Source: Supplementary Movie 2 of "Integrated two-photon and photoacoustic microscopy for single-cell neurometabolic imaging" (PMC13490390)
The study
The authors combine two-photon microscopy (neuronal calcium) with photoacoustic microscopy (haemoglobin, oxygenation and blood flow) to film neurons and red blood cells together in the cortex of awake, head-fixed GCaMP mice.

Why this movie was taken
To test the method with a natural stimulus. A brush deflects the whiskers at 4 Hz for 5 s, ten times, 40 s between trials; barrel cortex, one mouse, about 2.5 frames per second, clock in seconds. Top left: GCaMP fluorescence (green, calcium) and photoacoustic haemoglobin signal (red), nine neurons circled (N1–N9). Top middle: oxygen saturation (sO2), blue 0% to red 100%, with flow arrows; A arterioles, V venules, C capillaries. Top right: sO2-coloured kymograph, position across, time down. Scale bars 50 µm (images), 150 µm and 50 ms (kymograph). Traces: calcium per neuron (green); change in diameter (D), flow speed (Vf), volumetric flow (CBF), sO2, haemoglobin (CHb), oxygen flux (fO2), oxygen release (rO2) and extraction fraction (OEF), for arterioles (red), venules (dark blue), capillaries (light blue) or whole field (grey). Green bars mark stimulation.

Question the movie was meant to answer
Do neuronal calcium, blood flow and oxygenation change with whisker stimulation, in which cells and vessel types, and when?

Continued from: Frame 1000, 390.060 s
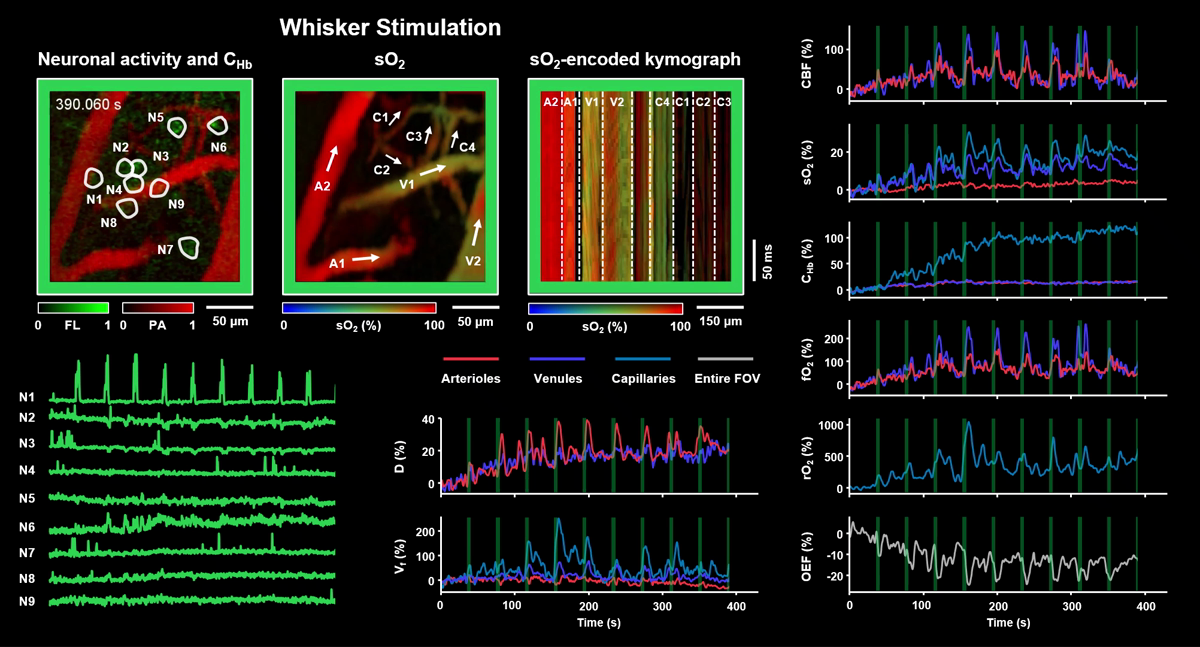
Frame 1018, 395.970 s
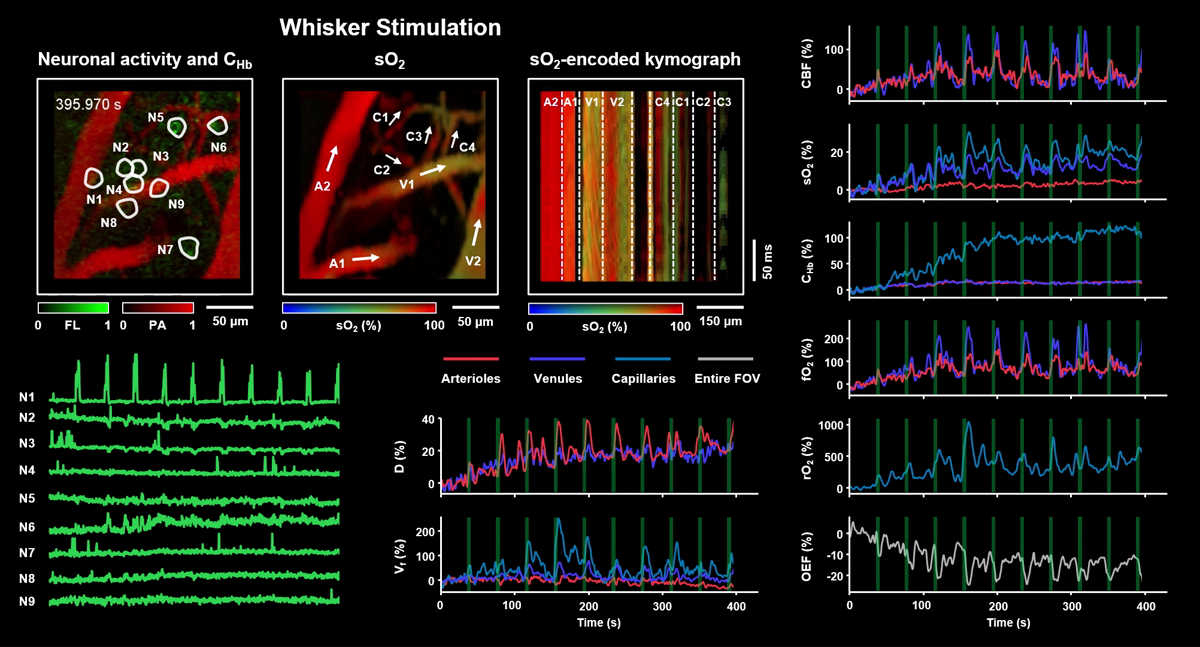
The tenth touch repeats the full sequence: N1 fires first, and oxygen supply overshoots within seconds. N1 brightens within about a second of brush onset, is bright again late in the brush and dark about a second later, making ten responses in ten. Its trace peak recovers from the low eighth and ninth trials to nearly that of the first, so its response varies without fading steadily. The uncircled patch near A1 brightens again too. N9 stays quiet during touch, so its transient before the brush was spontaneous.

V1 gains oxygen over the first few seconds and stays better oxygenated after N1 dims. This time the arterioles start from a quiet baseline: A2 begins to widen about 2–3 s into the brush, and arteriolar diameter climbs from the low twenties to about 38%. CBF approaches 90%, capillary speed and oxygen release rise, and OEF falls back towards −20%, so delivery again exceeds extraction. Arteriolar speed rises only slightly, supporting dilation as the main vascular step. Recovery is not yet visible. Tissue shift leaves C1–C3 streaks unreliable and could inflate the widening.

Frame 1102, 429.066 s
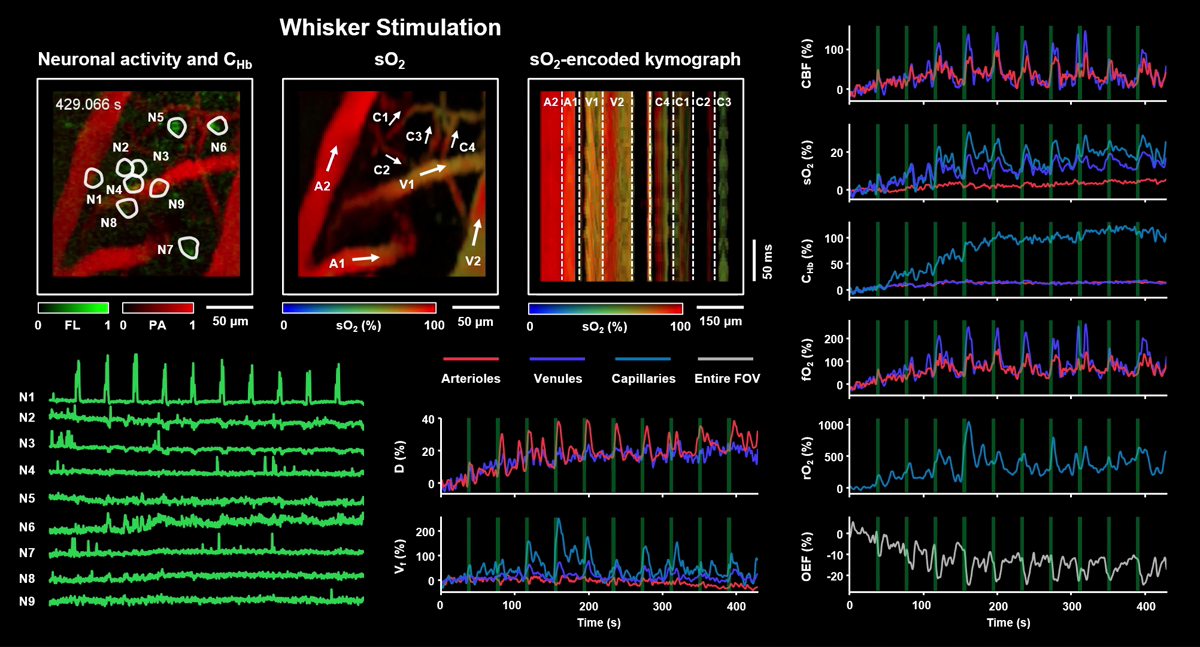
The tenth supply surge fades, but the vessels do not settle: further surges appear with no touch. N1 falls silent as calcium clears, and the other circled neurons show only small fluctuations. OEF bottoms near −24% soon after the brush, then swings between about −13% and −20%. Arterioles narrow from about 38% to about 20%, widen again to about 32% near 416 s, narrow once more, and are widening steeply at the very end. V1 and C4 lose oxygen over 10–20 s as slower blood gives up a larger fraction, then brighten sharply in the last seconds as capillary speed jumps from below its starting value to about +90% and the tissue shifts. CBF swings from near its starting value to about +45%. Movement or arousal probably drives these waves.

Across ten trials, N1 is the only one of nine circled cells that reliably tracks touch, joined by an uncircled patch near A1. Arterioles usually follow with dilation, venules and capillaries with variable flow and oxygen gains, so delivery repeatedly exceeds use; the eighth and ninth surges partly preceded touch. Wider vessels and capillary CHb near 100–110% outlast N1's firing, but slower arteriolar blood keeps resting flow near its starting level. One mouse cannot separate touch, arousal and slow drift.

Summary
Whisker input excites barrel cortex. Spiking lets calcium into neurons, and vessels adjust the red-cell supply that replaces the oxygen used. From 0 to 35 s, N3 and others fired without touch while perfusion drifted upward. Ten brush trials followed, from about 35 to 395 s. N1 fired in every trial, usually brightening within 1–2 s and dimming around brush offset; an uncircled patch near the end of A1 brightened each time too. In most trials arterioles began to widen 1–4 s into the brush and peaked between late stimulus and a few seconds after it, up to nearly 40% by trial four (160 s), with little change in arteriolar speed, probably as smooth muscle relaxed. Capillary and venular flow rose more variably; capillary speed peaked near +250% in trial four. Capillary sO2 gained up to 30% and venules less, while OEF fell to about −24%, so supply outran use. Each surge faded over 10–30 s. Arteriolar diameter, oxygenation and capillary CHb stayed raised to 429 s, but CBF fell back close to its starting value between later surges. Surges also came without touch, near 106, 138, 309, 345–350, 416 and 428 s; those at 309 and 345–350 s came just before brushes eight and nine.

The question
Partly answered. Calcium follows touch clearly in one circled cell: N1 responds in ten of ten trials, while the other eight show no reliable response. An uncircled patch responds as consistently, so N1 is not alone. Supply changes usually follow N1: arterioles dilate repeatedly, venular CBF and capillary speed rise variably, sO2 rises in capillaries and venules but hardly in arterioles, and OEF falls. The 198.576 s and 429.066 s traces show this best. Trials eight and nine do not fit: arterioles had already dilated by touch onset and narrowed during the brush, visible by 316.776 s and 356.964 s. The order of vessel types is not resolved. Slow drifts, tissue shifts, a single mouse and no whisking or arousal record prevent attributing every surge to touch alone.

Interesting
First, vascular surges do not simply follow N1: its tallest peaks come in trials two and three, the largest capillary surge in trial four, and surges before brushes eight and nine come with N1 silent. Fidgeting drives such waves in awake mice [PMC8802326], and the tissue shifts near both; anticipation of a regular 39 s rhythm is a weaker guess. I am sure of the timing, unsure of the cause. Pupil and whisker tracking, randomised intervals and noradrenergic blockade would test it.

Second, arteriolar diameter settles about 20% up while arteriolar speed ends about 30% below its starting value, so resting flow barely changes. Lasting loss of smooth-muscle tone with downstream resistance or pressure adjusting could explain it, through arousal, repeated touch or laser warming. The paper's recording without stimulation (Supplementary Movie 1) also shows capillary flow climbing over 200 s, so touch is not needed for slow drift. Sessions without touch and with varied laser power would separate these.

Third, capillary CHb roughly doubles by about 200 s, whereas arterioles and venules gain only about 10–15%, and N6's fluorescence steps up over 140–155 s and stays up. Capillaries may hold more red cells, through pericyte relaxation or rerouted flow. I am only moderately sure, because focus drift affects thin vessels and single cells most. Counting labelled red cells alongside a plasma dye and repeated depth stacks would test this.

